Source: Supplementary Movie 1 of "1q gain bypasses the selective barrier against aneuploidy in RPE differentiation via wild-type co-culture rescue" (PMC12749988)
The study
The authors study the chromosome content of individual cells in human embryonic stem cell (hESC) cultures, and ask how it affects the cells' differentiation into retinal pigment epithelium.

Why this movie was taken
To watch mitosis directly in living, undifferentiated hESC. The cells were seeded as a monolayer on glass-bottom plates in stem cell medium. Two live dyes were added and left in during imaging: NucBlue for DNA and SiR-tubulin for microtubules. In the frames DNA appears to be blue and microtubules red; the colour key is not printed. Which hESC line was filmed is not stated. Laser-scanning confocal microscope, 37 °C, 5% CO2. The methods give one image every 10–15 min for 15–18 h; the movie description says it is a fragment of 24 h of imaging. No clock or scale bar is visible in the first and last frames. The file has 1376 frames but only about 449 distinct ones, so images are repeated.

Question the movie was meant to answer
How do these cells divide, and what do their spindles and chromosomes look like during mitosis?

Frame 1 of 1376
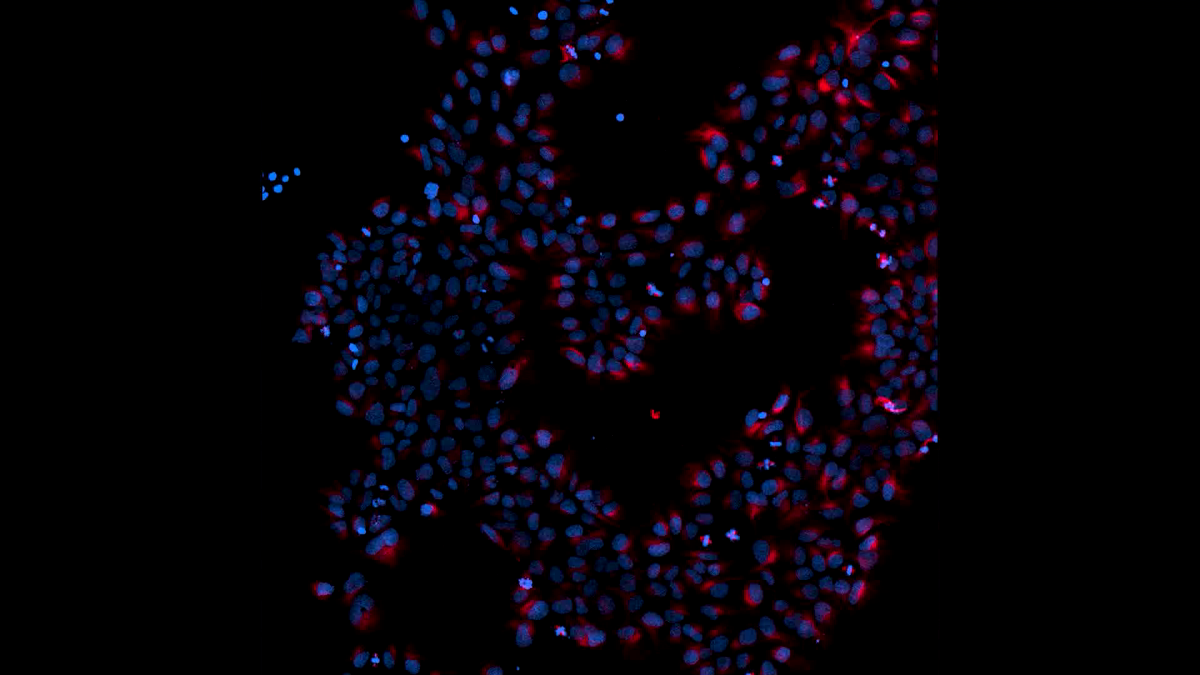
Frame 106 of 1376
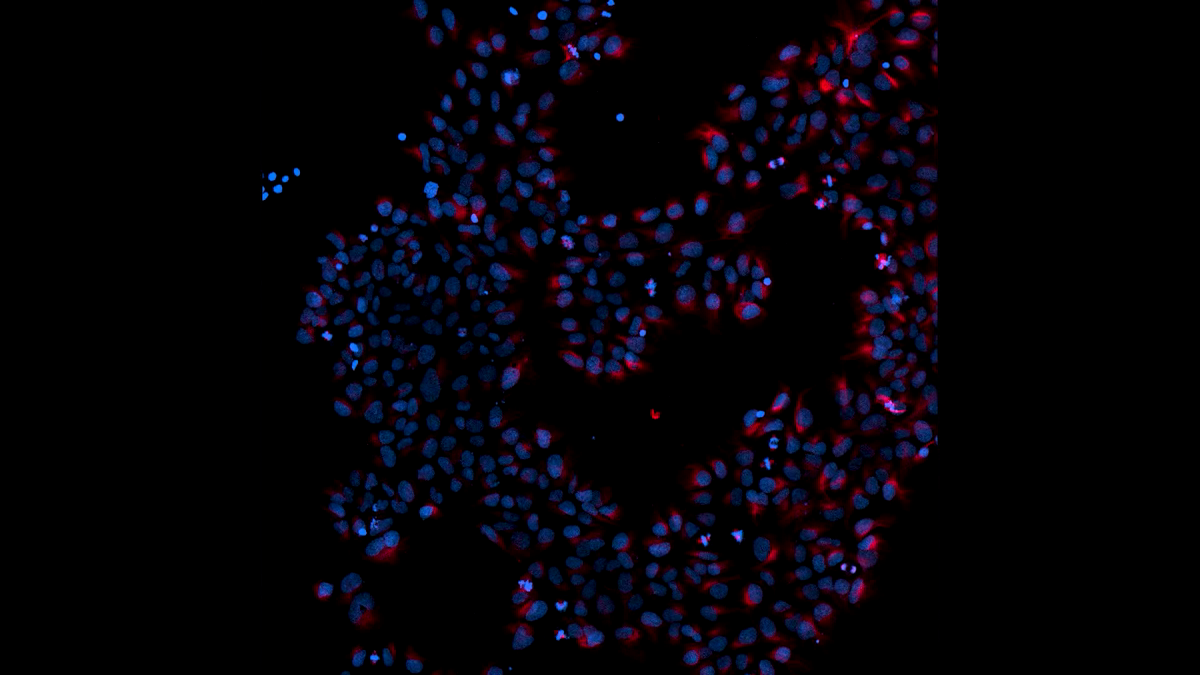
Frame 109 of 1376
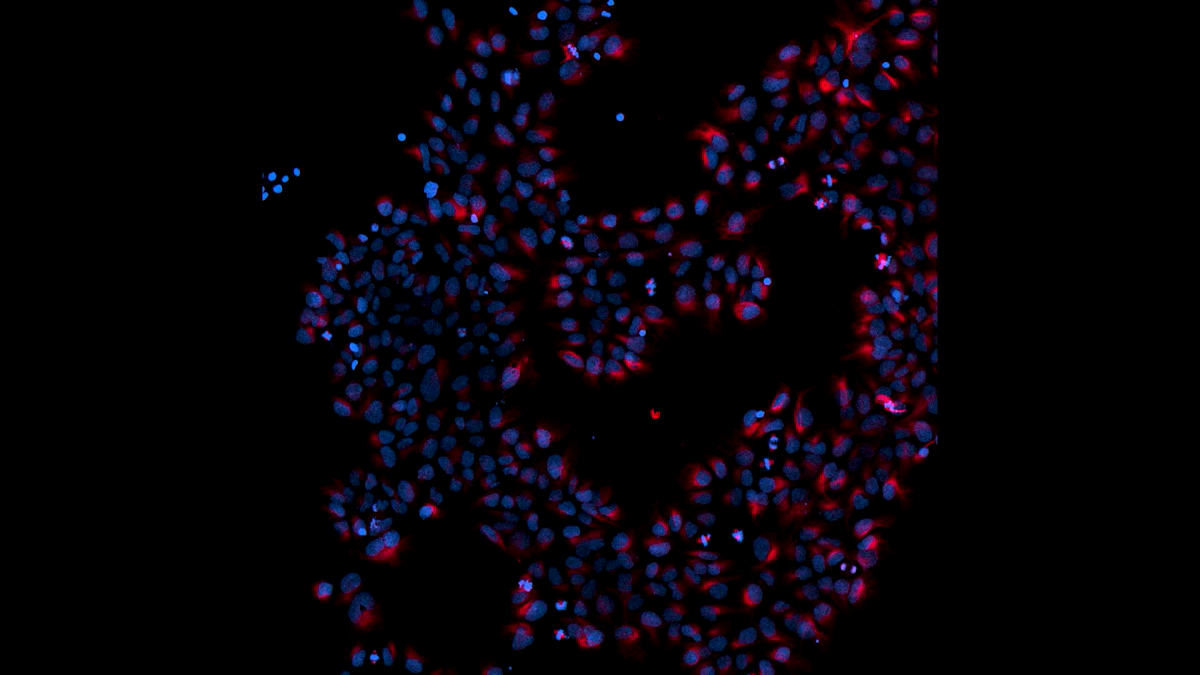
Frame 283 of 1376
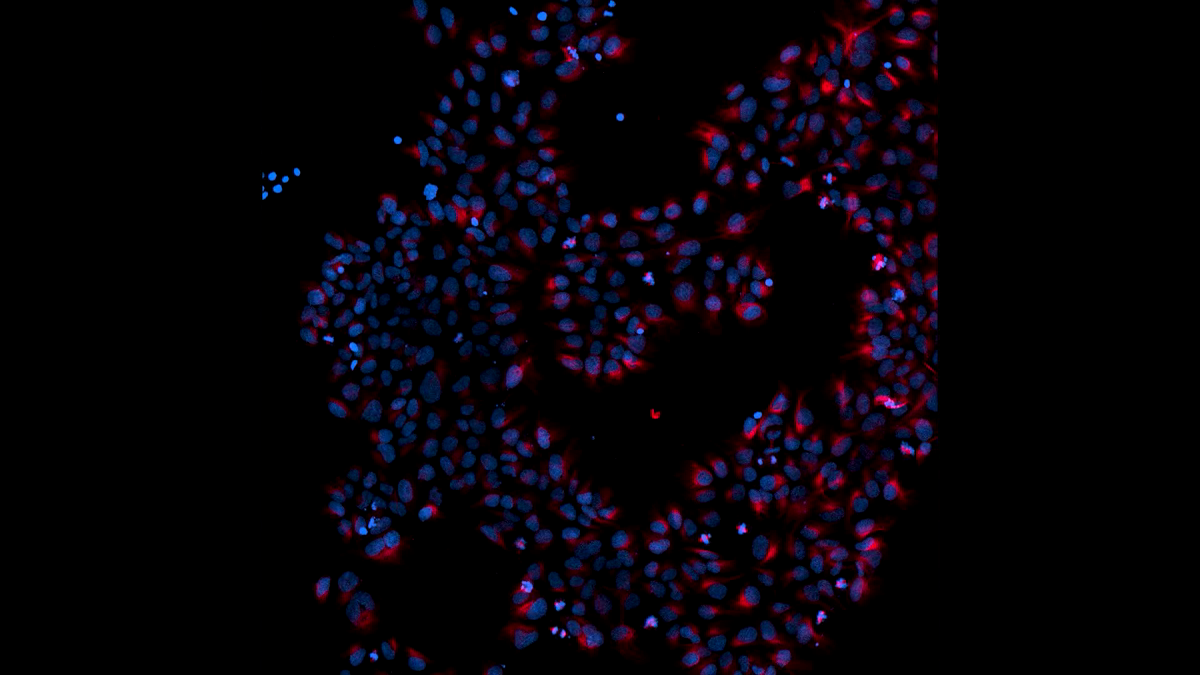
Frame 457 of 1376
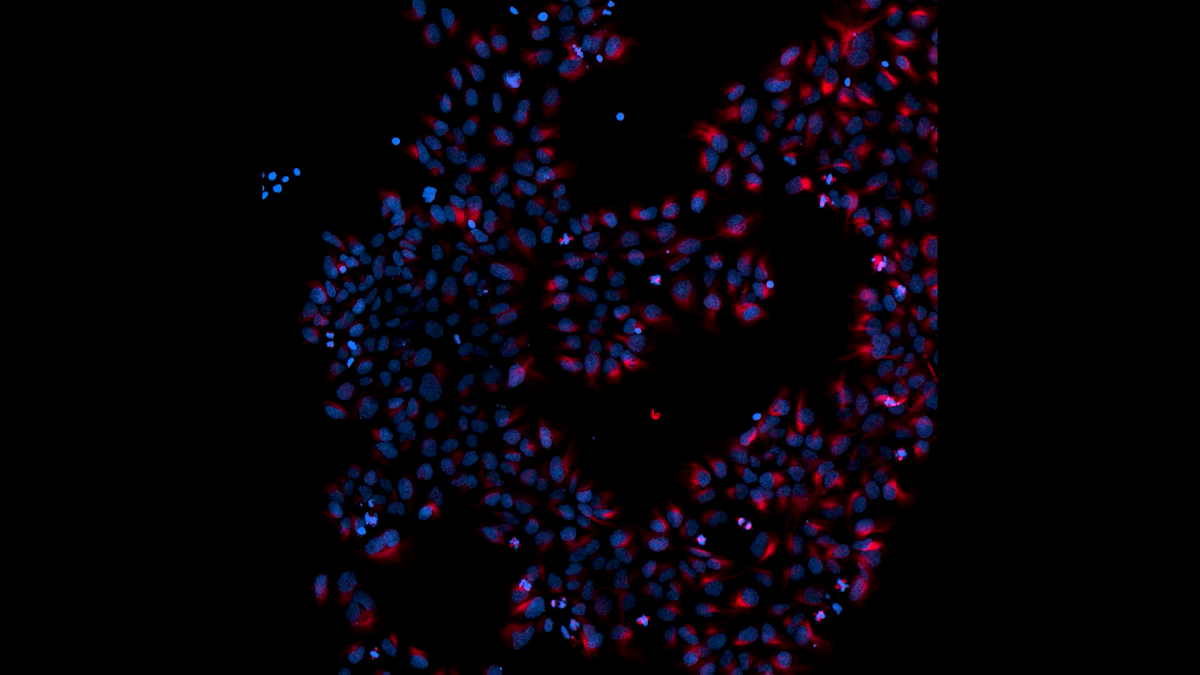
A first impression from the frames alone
One cell stays in mitosis for essentially the whole film, then starts anaphase. Seen: a condensed chromosome figure with spindle tubulin persists from first to last frames. It appears to be the cell whose bent plate had one pole on each side and rotated early on. In the last images its chromosomes open between one focus and two close foci. It neither slips out nor dies during about 15-24 h (even spacing assumed). Inference: prolonged arrest may itself have split a pole or loosened sister cohesion, so the multipolar form could be a consequence of delay and not only its cause. In other cells, prolonged metaphase is known to cause cohesion fatigue and centriole disengagement.

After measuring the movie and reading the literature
Stem cell stuck in mitosis, then starts anaphase
One stem cell (1 of 1 followed throughout) stays in mitosis for at least 168 of the movie's roughly 172 images and begins to separate its chromosomes in the last three, but all nine other divisions timed from entry are also long in images, the true duration in hours is unknown, and whether the wait created its extra spindle pole cannot be told.

What cannot be tested comes first: the movie has no clock, no second movie, no unstained control and no centrosome marker, and it ends before the outcome.

The observation holds. One human embryonic stem cell was linked through 172 of 172 source images. Its foci rotate and rearrange, so it is neither a corpse nor a relay of cells. In the last three images the plate swells and a gap opens between one focus and two close foci. The same start is seen in 10 of 10 other anaphases shown beside it. Anaphase onset is the best reading; completion is unseen.

The cell is the extreme of a general pattern. Nine of nine cells timed from entry take 41-98 images to anaphase (median 71); this one takes at least 168, and a bipolar neighbour at least 118.

Whether delay made the third pole cannot be told. I ran the missing test, counting foci through the wait, and it went partly against me. In two of nine timed cells a third focus is absent in the first quarter and present in 88% of last-quarter images, and both divide three ways. The target also shows three foci most often late. Pole splitting would look like this, and so would close poles spreading or rotating into view. On the other side, the target's chromosomes are three-armed by images 10-20 and show three foci by images 78-89, two of nine cells have three foci early, one of those fell to two and divided in two, and the bipolar cell never split. The count misses poles in a cell that visibly divides three ways, so it is weak evidence in either direction. I favour early non-bipolarity at about 50%, against 25% for delay-induced splitting.

The 15-24 hours is doubtful. At 10-15 minutes, 172 images would last 29-43 hours, longer than any stated duration. Chromosome masses reach 8-11 pixels apart in about 4-6 images, and nuclei rise only from 454 to 468. At ordinary anaphase speed the film would cover roughly 3-4 hours. This is inference from an assumed pixel size; a culture slowed throughout by dye or light is the alternative.

The source reports tripolar mitosis, with two untimed stills in Fig. 2f, and I found no mitotic durations in text or supplements. Delay-induced centriole disengagement and cohesion fatigue are published. What remains is one unmarked example and a caution: the interval and the dye effect need checking before the movie is read as spontaneous error.

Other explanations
1. Delay split a pole or disengaged centrioles (first reader). For: late third focus in 2 of 9 timed cells and in the target; known in RPE1. Against: early three-armed DNA in the target; three foci early in 2 of 9, one of which, (584,582), went from three to two and divided in two; the bipolar cell never split. About 25%.
2. Cohesion fatigue at the end instead of anaphase. For: long wait. Against: the published form is gradual, followed by arrest and death; here a gap opens in about 2 images, as in 10 other dividing cells. About 10%.
3. Delay entirely from dye or light. For: 9 of 9 timed mitoses are long in images; SiR-tubulin left in at 100 nM; light prolongs mitosis. Against: no control; if the clock is 1-1.5 min per image, most peers are not much delayed. About 20% as sole cause.
4. Succession of cells or dead cell: excluded by 172 of 172 links and moving spindle. Under 2%.
5. Slippage: foci stay bright and DNA splits along the axis. About 5%.
Rivals overlap; percentages do not sum to 100.

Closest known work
Nearest: PMC5474744 (opened): mitotic delay in RPE1 causes time-dependent centriole disengagement and pericentriolar fragmentation, mostly re-clustered by HSET; 10.3% multipolar after arrest. The proposed mechanism is thus published. Left as new: only an unmarked hESC example with uncertain clock.
PMC12749988 (source; passages read): same movie, tripolar divisions, no durations.
PMC10602348 (opened): microtubule poisons give multipolar spindles and tripolar divisions; drug-treated cells.
PMC3492190 (opened): cohesion fatigue after prolonged metaphase in HeLa, then arrest and death; no clean split as here.
PMC10620154 (opened): light prolongs mitosis in RPE1 and fibroblasts.
PMC12701065 (opened): taxane SiR probes toxic at nanomolar doses (SiR-CTX 62.5 nM at 24 h); a cabazitaxel probe, not this SiR-tubulin.
PMC5511046 (opened): ABR-depleted hESC have extended mitosis and spindle defects; control duration not in the text read.
PMC6994698 (opened): SiR-tubulin is taxane-based; no mitotic timing found.
PMC7618924 (abstract only): multipolar spindles in human embryos.

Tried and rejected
Claim in my first draft that neighbours carry several foci from entry: a check supports it in only 2 of 9, so withdrawn. Focus counting as proof of pole number: misses poles in (305,605), which divides three ways. Succession of cells: rejected. Interpolated images: no sign in noise SD; noise correlation uninformative because static texture dominates. Global brightness step at the end: none in interphase blue median. Red-pattern correlation as life test: poor separation. Search for short mitoses with a second filter: none seen from entry to anaphase, but dim cells may be missed. Automatic links jump between close objects, so durations were read by eye.

